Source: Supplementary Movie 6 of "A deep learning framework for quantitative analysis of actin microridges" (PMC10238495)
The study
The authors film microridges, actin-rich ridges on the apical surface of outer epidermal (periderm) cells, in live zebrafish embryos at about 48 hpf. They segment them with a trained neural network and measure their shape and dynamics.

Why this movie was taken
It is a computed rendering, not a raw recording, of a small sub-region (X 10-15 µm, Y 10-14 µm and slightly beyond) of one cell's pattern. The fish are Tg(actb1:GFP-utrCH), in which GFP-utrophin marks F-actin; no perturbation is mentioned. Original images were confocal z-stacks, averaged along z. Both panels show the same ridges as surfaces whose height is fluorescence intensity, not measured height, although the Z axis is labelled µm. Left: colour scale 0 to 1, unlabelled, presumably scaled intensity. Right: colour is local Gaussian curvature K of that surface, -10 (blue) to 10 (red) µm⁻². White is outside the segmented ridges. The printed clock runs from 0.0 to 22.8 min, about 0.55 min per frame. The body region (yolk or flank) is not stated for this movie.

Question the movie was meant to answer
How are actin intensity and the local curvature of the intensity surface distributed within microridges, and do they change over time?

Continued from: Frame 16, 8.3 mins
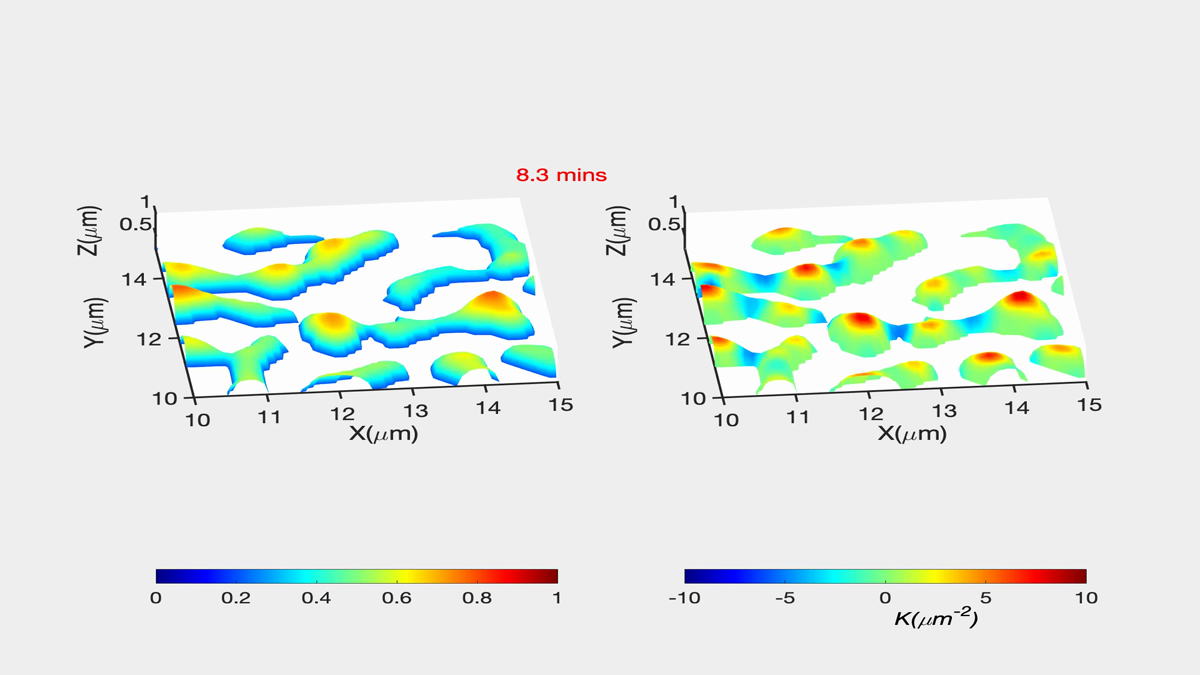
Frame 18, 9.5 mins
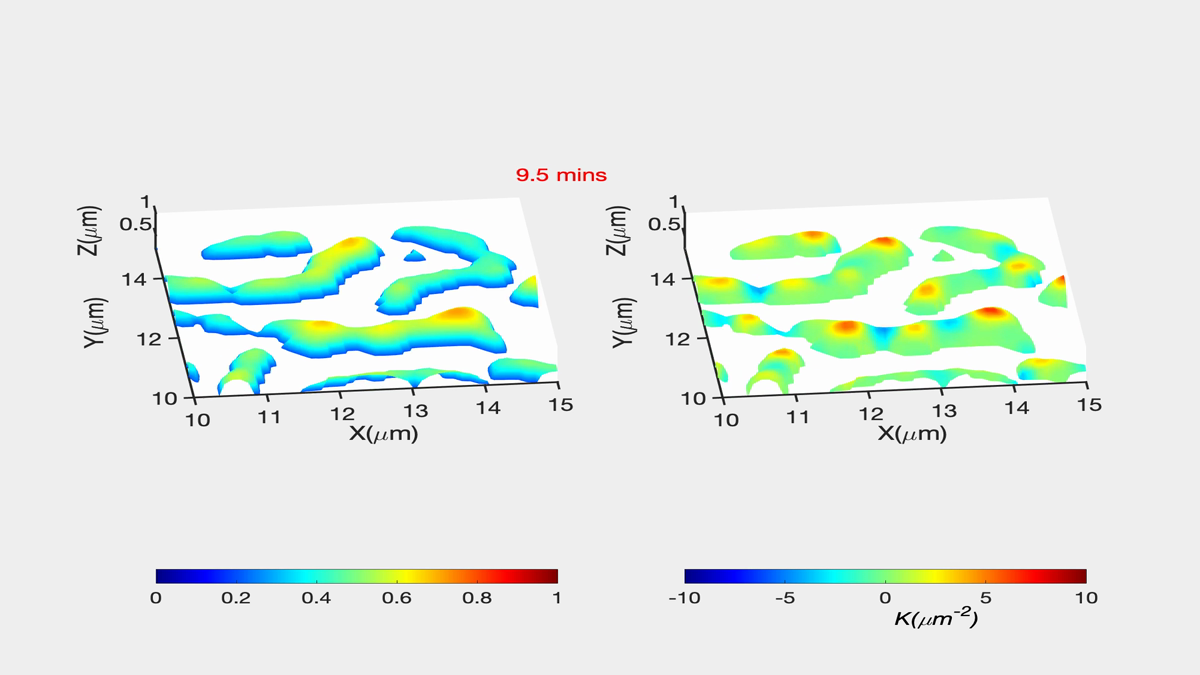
The cell rescues the weakening junction in its central microridge: the actin-poor neck noted at 8.3 minutes refills instead of breaking. By 8.9 minutes F-actin bridges the leading mound and the middle segment, which rises from about 0.5 to 0.65, but a gap opens on the segment's other side as the far peak drops from nearly 0.8 to 0.6. By 9.5 minutes that gap has closed too, leaving one ridge at about 0.6-0.7, with lower curvature peaks and shallower saddles. Actin is therefore more evenly spread along it. New assembly probably fills the links, though filaments redistributed from the peaks could contribute.

A thin, dim neck now ties this ridge to the neighbour at the patch edge, whose actin has fallen from about 0.8 to 0.4-0.5; partial drift out of view may contribute. The far-edge ridge only seemed to shrink to fragments and return: the pattern moved about 0.2 µm outward and then 0.4 µm back, and in a wider view of the same cell that ridge stays intact across the patch border.

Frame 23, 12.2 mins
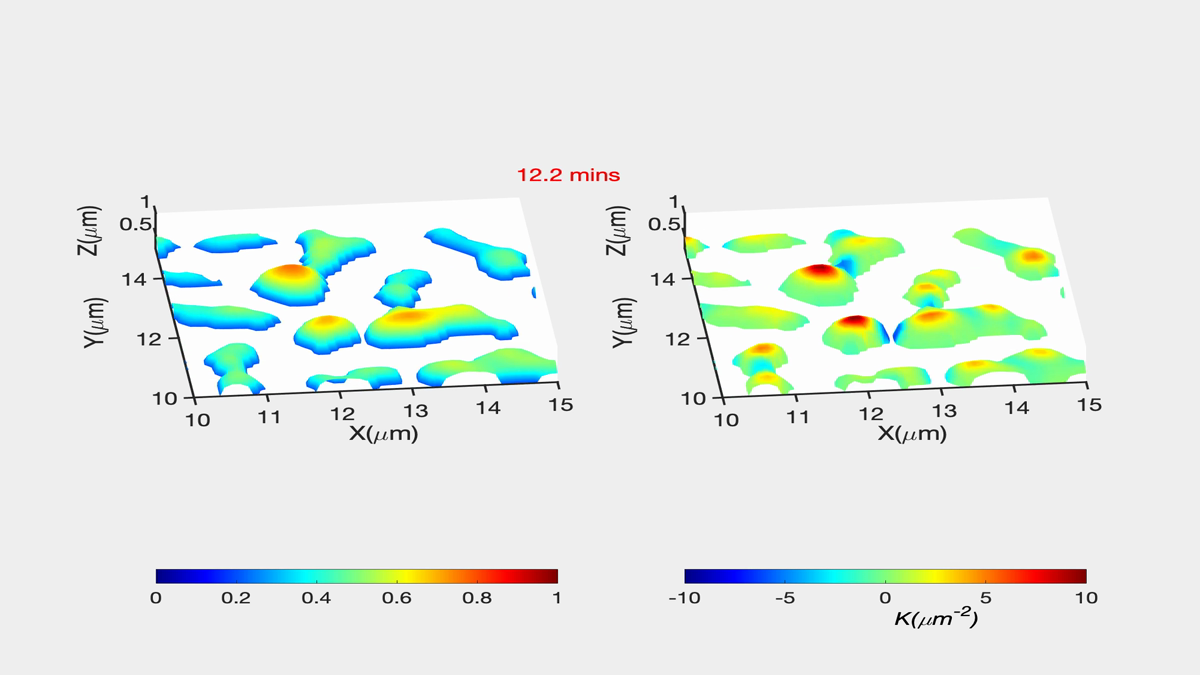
The cell breaks its long ridges back into compact, actin-rich mounds. The neck seen at 9.5 minutes first matured into a broad link, joining the central ridge to its neighbour by 10.0 minutes, but it was gone by 11.1 as F-actin fell to about 0.5; the whole cell dims by about a tenth at that moment, so part of this loss is shared. From 11.1 to the 12.2-minute frame the central ridge parts into a peg-like mound (about 0.7) and a longer ridge (about 0.75), apparently at the junction rescued earlier, so that rescue was only temporary. The upper ridge has likewise gathered a mound near 0.8, clinging to its branched partner by a negative saddle.

Both mounds have curvature near 10, so actin concentrates as links empty. This may reflect contraction drawing filaments inward, with loss in the links; local assembly in the mounds is also possible.

The very different layout at 11.7 minutes plays no part in this. Across the whole cell the 12.2 pattern follows directly from 11.1, while 11.7 matches the stray 5.6-minute frame once a shift of about 0.6 µm is removed. It is another image out of filming order, not a displacement or focus change, so the breakage falls within one half-minute step.

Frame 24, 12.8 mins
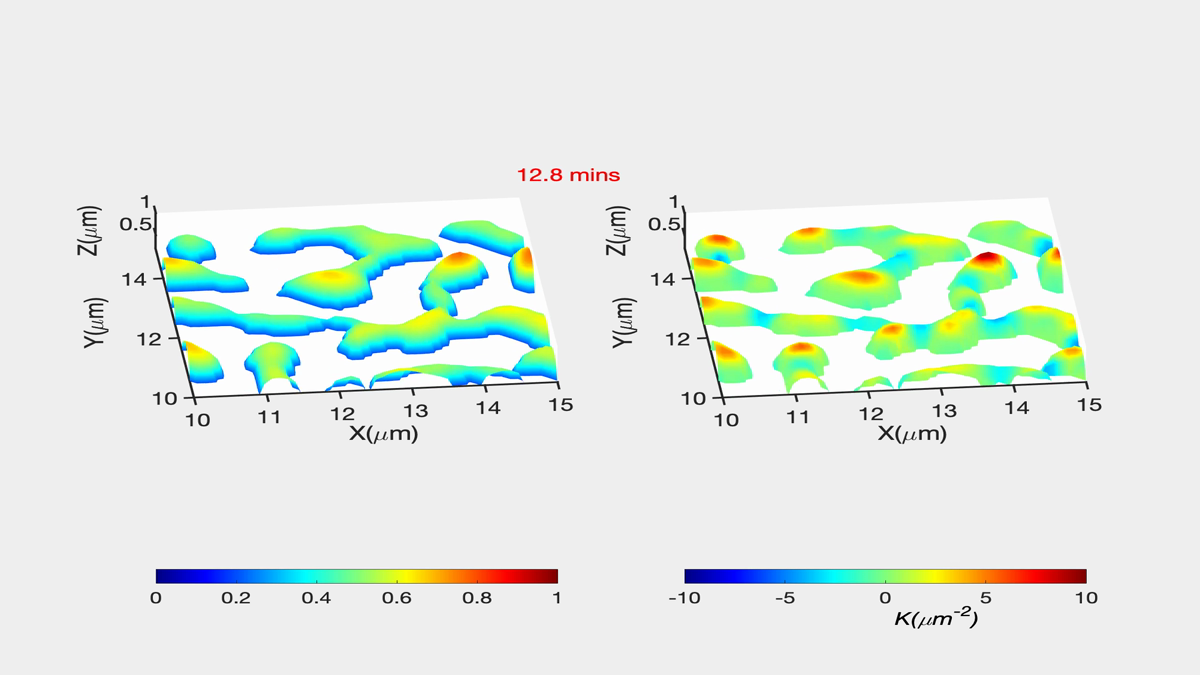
The cell reconnects its ridges within about half a minute, spreading F-actin back into links that had emptied. The peg-like mound and the longer ridge are again one central ridge, their gap filled to roughly 0.5 while both crests have fallen to about 0.6-0.65. A thin, dim neck also ties this ridge to the neighbour on the mound's other side. Likewise, the upper mound drops to about 0.7 as its saddle to the branched partner widens and flattens, and that partner joins the far-edge ridge.

Relaxing contraction could let filaments spread from mounds into links, though new assembly there is equally possible. Meanwhile, the small two-lobed ridge goes the other way: one lobe rises from about 0.4 to 0.8, with curvature near 10, so concentration is controlled locally and focus alone cannot explain it.

The whole ridge pattern also shifts by about 0.5 µm, bringing bright peaks at the patch edges into view; one of them also brightened, from about 0.65 just outside the patch to above 0.8. Such quick rejoining suggests that some earlier "breaks" were actin dips below the segmentation threshold, not true severing.

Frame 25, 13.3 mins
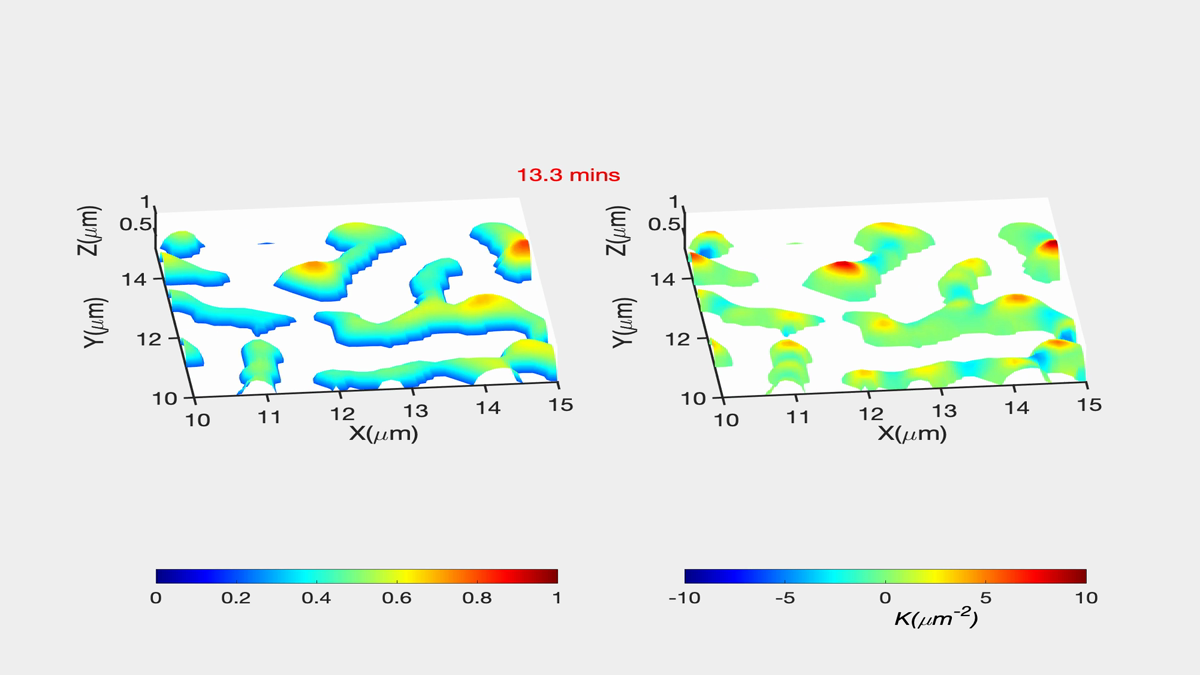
The cell lets the actin pulse in the small two-lobed ridge collapse within half a minute. Its bright lobe falls from about 0.8 to 0.45 and its curvature peak largely flattens, while the dimmer lobe joins the central ridge as a side branch. The concentrated F-actin was therefore short-lived, but the ridge outlasted it. Rapid local disassembly is the likeliest cause, though filaments could also have spread into the central ridge, where a separate peak reaches about 0.7.

Nearby, the upper mound re-concentrates from about 0.7 to 0.75, its curvature returning near 10, as the link to its partner dims to about 0.4. The far-edge ridge has separated from that partner; what is left of it lies almost wholly beyond the patch border, so the remaining speck understates it. The thin neck from the central ridge has also broken, so neither new connection lasted. Opposite changes in neighbouring ridges argue against focus alone.

A shared shift of about 0.3 µm probably removed some edge peaks and exposed more of the near-edge ridge, so its apparent lengthening need not be growth.

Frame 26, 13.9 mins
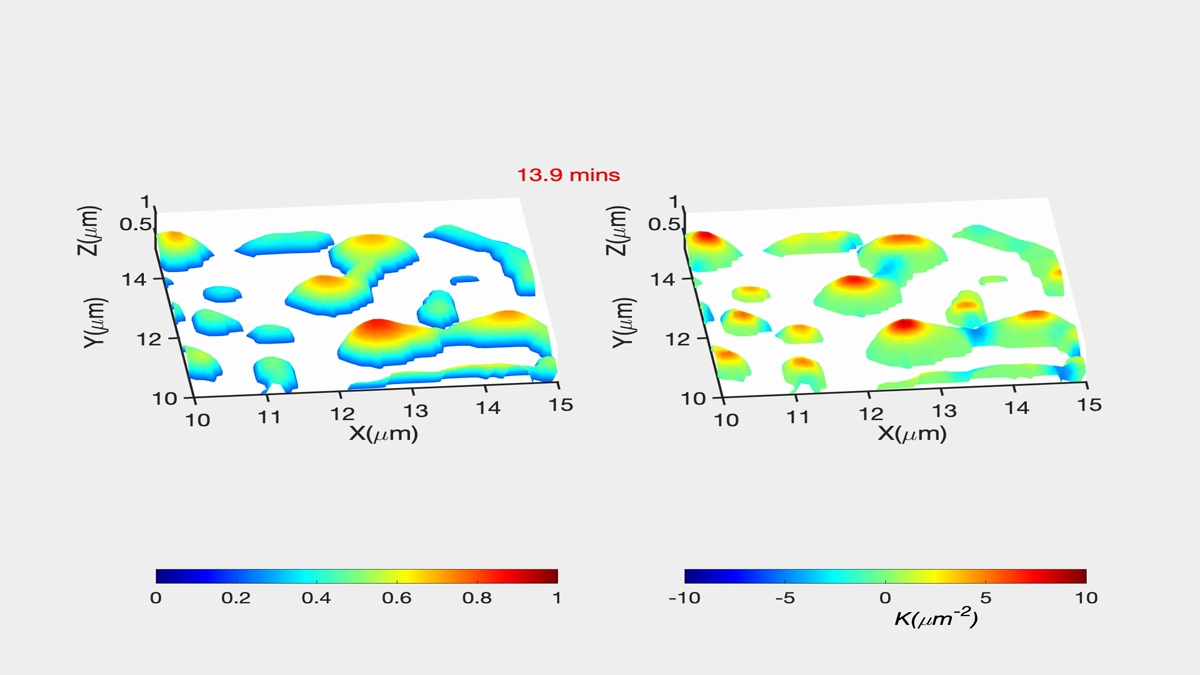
The cell gathers F-actin into mounds again, while neighbouring ridges break into peg-like pieces. The central ridge's leading end climbs from about 0.55 to 0.85 in half a minute, reaching strongly positive curvature as its thin tip disappears and the body broadens. Its other peak stays near 0.7, and a negative saddle now lies between them. The whole cell brightens by only a few per cent, so this is local. Contraction drawing filaments in from the tip would fit, but so large a rise probably also needs local assembly.

The side branch has shrunk to a peg near 0.45 with a small fragment beyond, so its junction was short-lived. Toward the opposite edge, two dim ridges have become separate pegs of about 0.35-0.45, each with its own curvature peak, consistent with links emptying first.

The upper mound and its partner both reach about 0.7 as their link brightens, so concentrating actin need not empty a junction. The far-edge ridge reappears mainly because the pattern has shifted about 0.4 µm back into the patch, so its return is not evidence of recovered actin. The same drift may explain the lost edge hotspot and the narrower near-edge ridge.

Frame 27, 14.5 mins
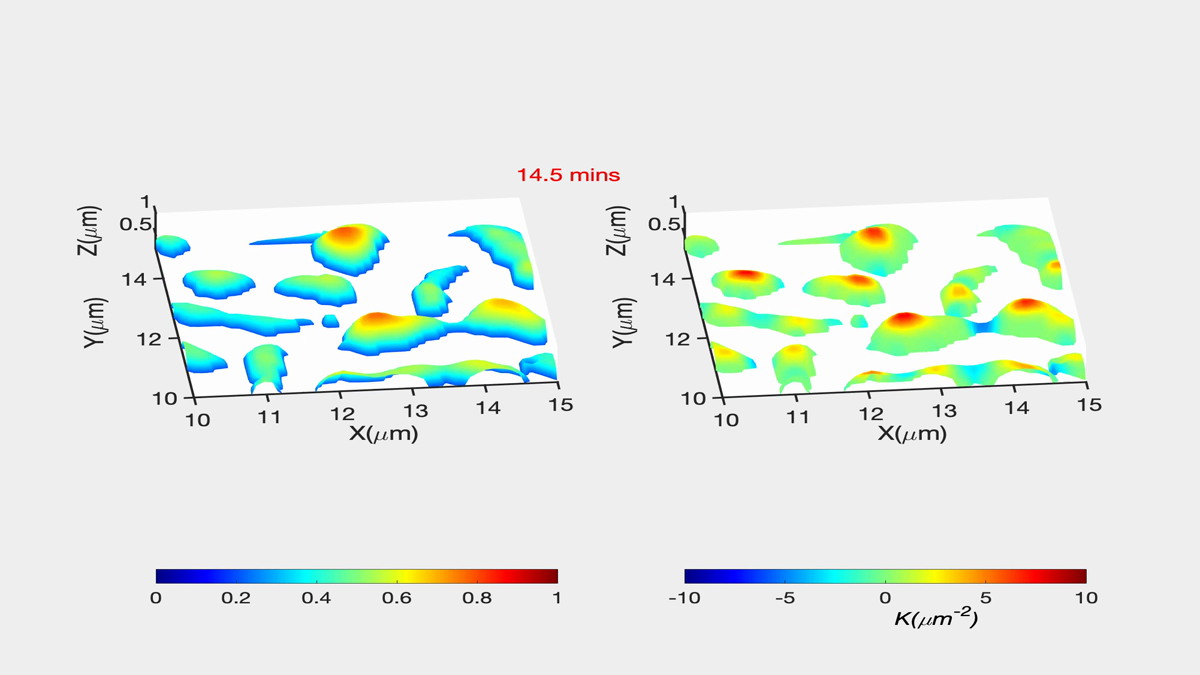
The cell redistributes F-actin between neighbouring ridges while some pegs link back together. The upper mound falls from about 0.7 to 0.55 as its partner rises to nearly 0.8 with a sharper curvature peak, and the junction between them empties. The intact link noted at 13.9 minutes therefore lasted no more than about half a minute. Filaments may have been drawn across before it broke, but disassembly on one side with assembly on the other fits equally well. The partner is again joined to the far-edge ridge, which looks like a thin tail only because most of it lies beyond the patch border.

The central ridge dips from about 0.85 to nearly 0.8 at its leading peak, and its neck thins to about 0.35 with negative curvature, so this link is weakening again.

Toward the opposite edge, two pegs rejoin as one dim ridge, suggesting their gap was partly a threshold dip. A neighbouring peg gains actin, from about 0.35 to 0.55, with curvature near 9. Slight drift may explain the lost edge mound and the fuller near-edge ridge.

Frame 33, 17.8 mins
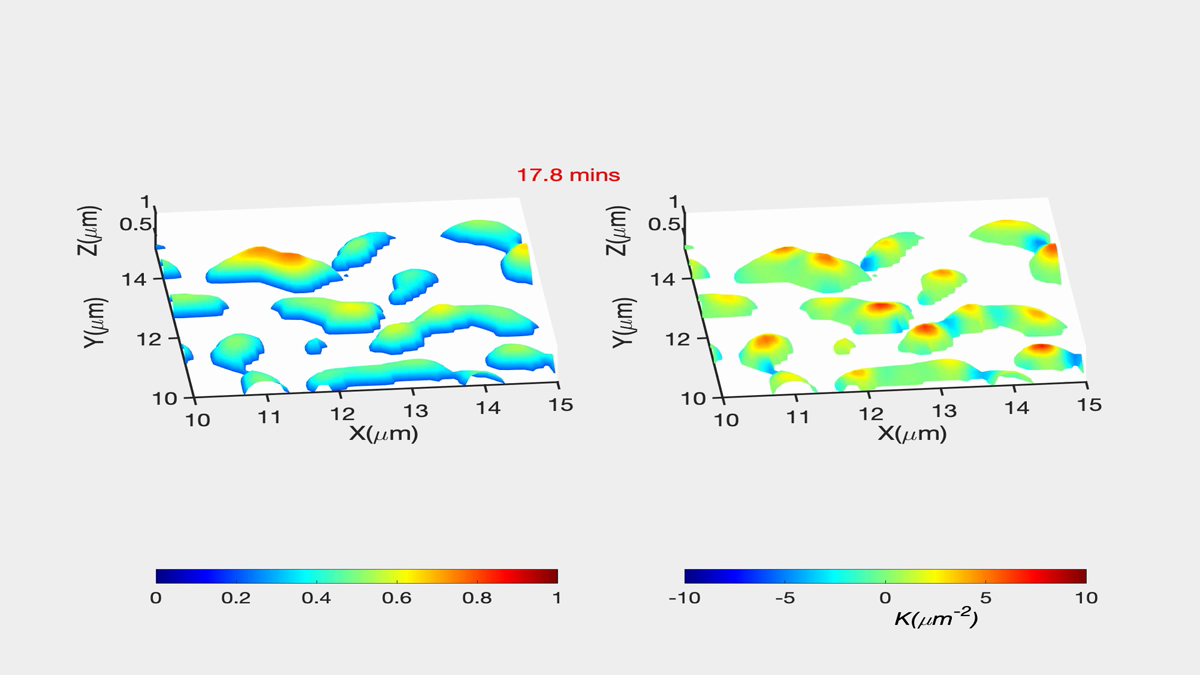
The cell loses its actin hotspots over the next few minutes and links its ridges into longer, dimmer structures. By 15.0 minutes F-actin fills the weak central neck, evening the ridge to about 0.6-0.7, so the link was rescued rather than broken. The upper mound and its partner also rejoin, and the side branch attaches to the central ridge at 15.6-16.1 minutes, then detaches. The central neck narrows again to a negative saddle at 16.7, yet by 17.2 a thin chain runs from the central ridge into the dim ridge beside it.

By then most actin is near 0.4, so links can survive while crests dim. The whole cell's signal drops by about a sixth at 15.6 and by a tenth at 17.2, so part of this dimming is shared: focus, averaging through depth, or a cell-wide fall in filaments. A near-edge mound at about 0.7 at 16.7 minutes is a local exception.

The 17.8-minute frame breaks the sequence. Its pattern over the whole cell has little in common with 17.2 but matches the stray 11.7-minute frame, so it too is out of filming order. Its long ridge near 0.8 and the split chain are neither a new pulse nor a breakage following 17.2.

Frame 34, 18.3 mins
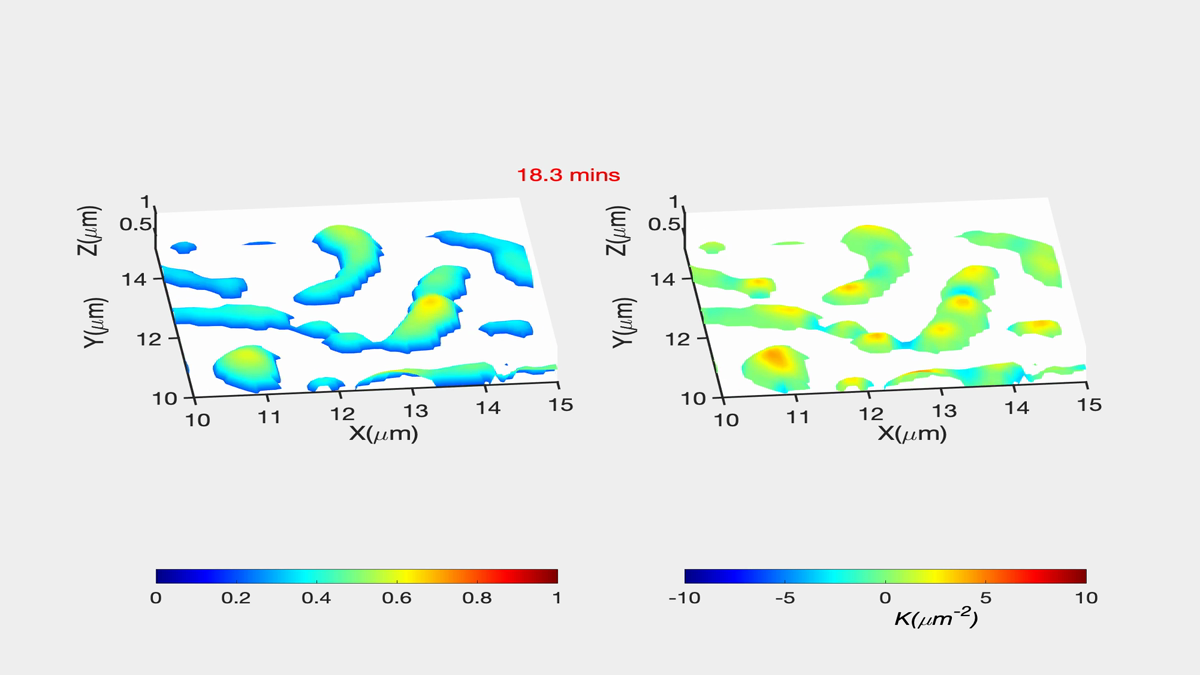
The central ridge exchanges partners while the chain of ridges described at 17.2 minutes persists. This frame follows directly on 17.2 across the whole cell, with the stray 17.8 layout playing no part. A dim ridge (about 0.4) still runs through two small beads into the central ridge. Beyond that, the central ridge has now fused with the side branch that stood apart at 17.2, while the segment that had continued it toward the patch edge is left as a separate small ridge. Actin has concentrated in the newly joined part, which rises from about 0.55 to 0.65-0.7 while the whole cell brightens by only about 4%, so local assembly or contraction is more likely than restored focus.

Within the chain, F-actin remains beaded: each bead has a modest positive curvature peak, and thin, actin-poor necks with negative curvature hold them together. These links persist at about 0.3 over this half-minute, so weak junctions need not break as soon as they thin. The threshold still decides whether so dim a link is drawn at all, so its apparent continuity, like its apparent breaks elsewhere, depends partly on segmentation.

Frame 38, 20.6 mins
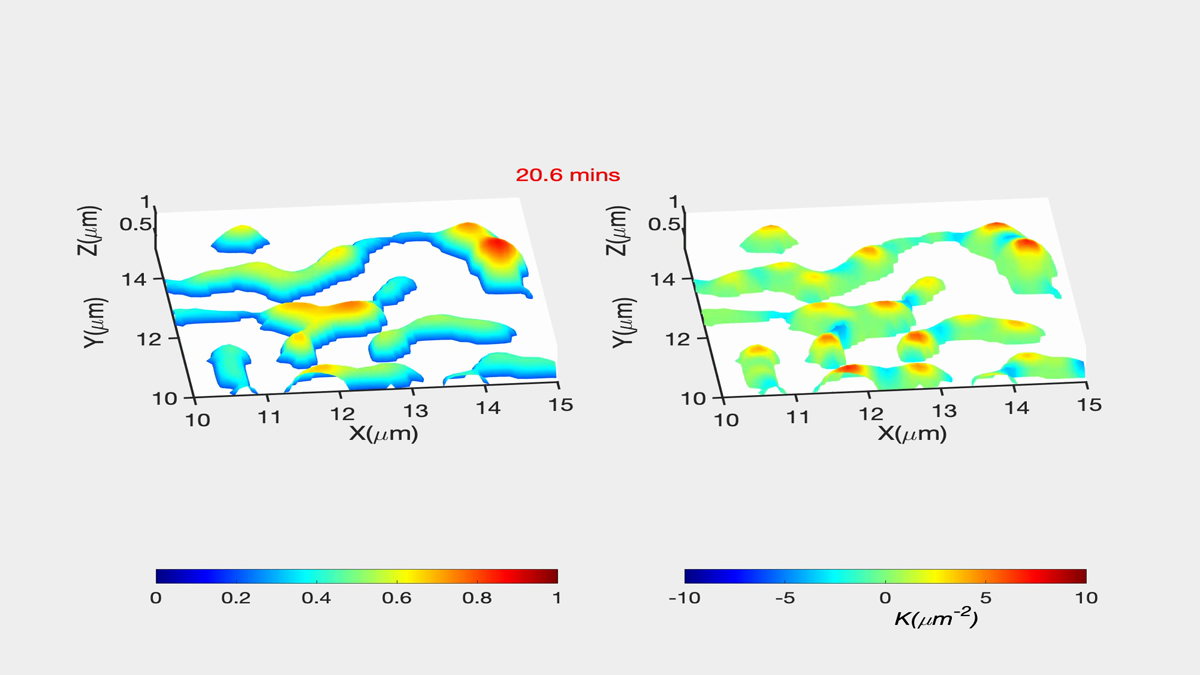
The cell keeps its ridge chain largely linked while F-actin along it rises and falls. By 18.9 minutes the neck to the central ridge empties, and that ridge's peak flattens from about 0.65-0.7 to 0.5 as it stays linked to the side ridge. By 19.5 the chain has rejoined as one long branched ridge, and its formerly dim part rises from about 0.45 to 0.75. The whole cell brightens by about 15% at the same time, so some of this is shared, but the gain here is several times larger and points to local assembly or contraction.

By 20.0 minutes most crests have fallen to about 0.35-0.5, and curvature along the chain is mostly near zero. The whole cell's signal drops by about a fifth in that step, so a focus change or cell-wide loss of filaments explains much of it. Yet the ridge stays continuous and gains a link to the far-edge ridge, so connections can outlast actin dips.

The 20.6-minute frame, with peaks near 0.9 and 0.75 and several mounds, does not continue from here. Over the whole cell it matches 17.8 and not 20.0, so it is out of filming order; its hotspots are real but did not arise in this half-minute.

